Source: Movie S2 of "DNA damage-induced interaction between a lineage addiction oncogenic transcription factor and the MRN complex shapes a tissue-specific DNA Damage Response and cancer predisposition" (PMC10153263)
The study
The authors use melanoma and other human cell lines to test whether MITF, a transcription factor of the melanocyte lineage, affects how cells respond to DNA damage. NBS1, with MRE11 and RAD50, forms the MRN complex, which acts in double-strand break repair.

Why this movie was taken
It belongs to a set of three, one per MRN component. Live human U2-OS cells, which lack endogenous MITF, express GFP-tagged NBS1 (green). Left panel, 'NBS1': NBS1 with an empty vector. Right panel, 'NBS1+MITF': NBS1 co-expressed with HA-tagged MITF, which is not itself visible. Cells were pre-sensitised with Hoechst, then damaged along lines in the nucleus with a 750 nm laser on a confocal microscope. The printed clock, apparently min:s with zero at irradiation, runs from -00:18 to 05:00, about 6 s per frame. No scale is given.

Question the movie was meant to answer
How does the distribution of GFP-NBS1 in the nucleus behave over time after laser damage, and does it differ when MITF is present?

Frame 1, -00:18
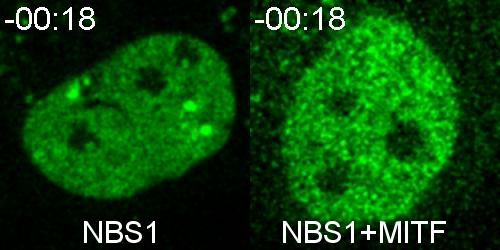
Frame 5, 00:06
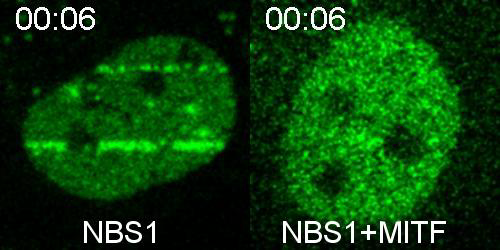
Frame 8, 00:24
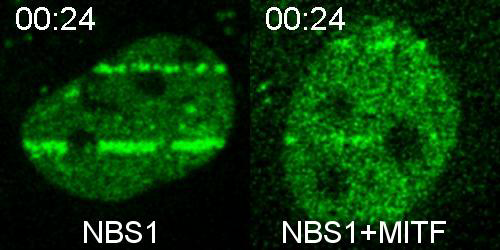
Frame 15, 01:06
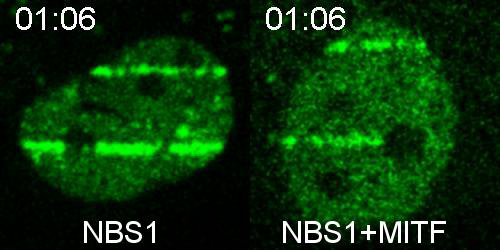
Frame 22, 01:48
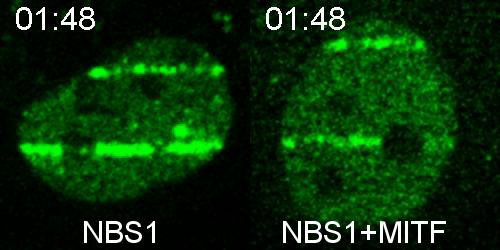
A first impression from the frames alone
Pre-existing NBS1 foci away from the tracks collapse within seconds of damage elsewhere in the nucleus. Seen: the foci are bright through 00:00, clearly dimmer at 00:06, and close to their surroundings by about 00:42. The edge focus is far from both lines, so direct bleaching by the line scan is unlikely (inference). The nucleoplasm dims too, but the foci nearly disappear while the nucleus stays visible. A possible reading is that NBS1 in these bodies exchanges quickly and is drained by new breaks, or that a damage signal releases it. U2-OS is an ALT line in which NBS1 is known to gather at telomere-associated PML bodies. A focus step at irradiation would look similar.

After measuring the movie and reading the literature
Old NBS1 foci fade after nearby laser damage
In one human cell, three bright clusters of the repair protein NBS1 that existed before laser damage faded over roughly one to two minutes while NBS1 built up on the damaged lines; whether the damage caused the fading was not tested.

The tests that would settle this are missing: no z-stack, no mock-irradiated cell, no second damaged NBS1 cell with foci. The nearest substitute, one GFP-MRE11 spot in Movie S1, did not collapse. What follows is therefore a description of 3 foci in 1 cell.

NBS1 belongs to the complex that first binds broken DNA. The vector cell carries three bright GFP-NBS1 foci before the laser fires. All three fade afterwards, but not as first described. At 00:06 they dim, and so does the nucleoplasm, by 17%; relative to it the foci are nearly unchanged for 12 s, though clipped pixels before irradiation hide some loss. A focus-specific loss then follows. Low and mid lose half their excess, relative to nucleoplasm, by 42-48 s, the edge focus by about two minutes. The edge focus is still plain at 00:42, and it is not the most distant one: mid, about 4 um from both lines, is.

Is it biology or optics? For biology, the three foci fade gradually and at different rates, a dark slit and one nucleolus keep their depth, and a faint spot about 2 um from one fading focus grows into a round body. Against it, nuclear texture changes abruptly at irradiation, another nucleolus becomes shallower, briefly at 12 s and strongly by the end, and the nuclear area shrinks about 5%. Single foci could have left the plane. A uniform bleach would keep the ratio, but faster bleaching of a slowly exchanging fraction is possible with only 18 s of baseline. I put true loss of NBS1 from the foci at about 50%.

That damage causes the loss is untested. If it does, draining of free NBS1 at constant affinity is not enough, because focus excess falls further than nucleoplasm; this is inference. That the foci are telomere-associated PML bodies is not shown.

In Movie S1 the MRE11 spot's excess over nucleoplasm falls only from about 1.1 to 0.79, while a cytoplasmic spot stays near 0.7. The NBS1+MITF cell has no comparable foci.

The source paper does not mention the foci. Fig. 3E shows this cell and plots only stripe/nucleus ratio. Nearest opened work suggests that dense damage sequesters free NBS1; NBS1 exchange at damage is established. What is left as new is the fading of old foci within two minutes, in one cell; one relevant paper could not be opened. A modest lead.

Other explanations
1. Foci moving individually out of the optical plane (~30%). For: texture step at irradiation, nl1 becoming shallower, low focus broadening (rms 4.9 to 5.7). Against: slit and nl3 persist; all three fade gradually. The growing neighbour excludes only a whole-region shift, not movement of single foci. Not excluded.
2. Bleaching as main cause (~10%), by imaging or out-of-plane 750 nm light. For: total nuclear signal falls ~7% at once and ~25% by 5 min; a slowly exchanging focus could bleach more than a refilled nucleoplasm. Against: uniform bleaching keeps the ratio; the ratio is steady over the 4 pre-frames, but those cover only 18 s and are clipped.
3. The low focus moved to become the round body (~10%, that focus only). For: it broadens toward the line as the body grows. Against: both spots are seen together in frames 4-9; cannot explain mid or edge.
4. Spontaneous turnover unrelated to damage (~5-10%). Three foci of one cell fading together makes it less likely, but no undamaged cell was filmed.
5. Display clipping. It hides the true starting level and makes the early course unreliable; it cannot create the fall to background.

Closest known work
Nearest opened: PMC10259794, U2OS NBS1-GFP after alpha and gamma radiation, ~1.0 background focus per unirradiated cell; it attributes low off-focus background to sequestration of free NBS1 into damage. Same depletion idea; old foci are not followed and the time scale is minutes to hours. Left as new: the time course of three pre-existing foci fading within ~2 min, in one cell.
PMC5980967 (opened): EGFP-NBS1 and mRFP-PML in U2OS after UV-A spot damage; new PML bodies at the damage periphery by 30 min. Loss of old NBS1 foci not reported in passages read.
PMC3582506 (opened): NBS1-GFP FRAP in U2OS, two binding modes at damage, mobility outside foci unchanged by irradiation. Supports exchange only.
PMC4756852 (opened) and PMC10319438 (opened): nothing on old NBS1 foci in passages read.
PMC2064496 (Dellaire 2006, PML bodies and NBS1) could not be opened; a prior report there is not excluded. Only passages around search words were read.

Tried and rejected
Max-in-window tracking was noisy (random-site 95th percentile up to 2.7) and in it the mid and low foci sink into the random-site range by about a minute while low later exceeds it in some frames; replaced by fixed, drift-corrected discs with a random-site null. The first annulus for the edge focus included the outside of the nucleus. Mid's late negative values (to -0.28) show that local backgrounds are biased late on. Edge-width sharpness had SD 7-9 px and is unusable; its mean widened 3.0 to 4-5 px, the direction a focus change would give. Nucleolus nl2 was not drift-corrected and lies by the line.
MRE11 spot as a repeat: raw 231 to 89, ratio to surroundings 2.29 to 1.75, excess/nucleoplasm ~1.1 to 0.79. The cytoplasmic spot in the same cell: raw 157 to 74, ratio 1.98 to 1.98, normalised excess 0.71 to 0.75 (dip 0.59). So mainly bleaching, with at most a modest relative loss; my first version called the two spots alike, which was too strong. Total-signal conservation was not pursued because up to 22% of track pixels are clipped.

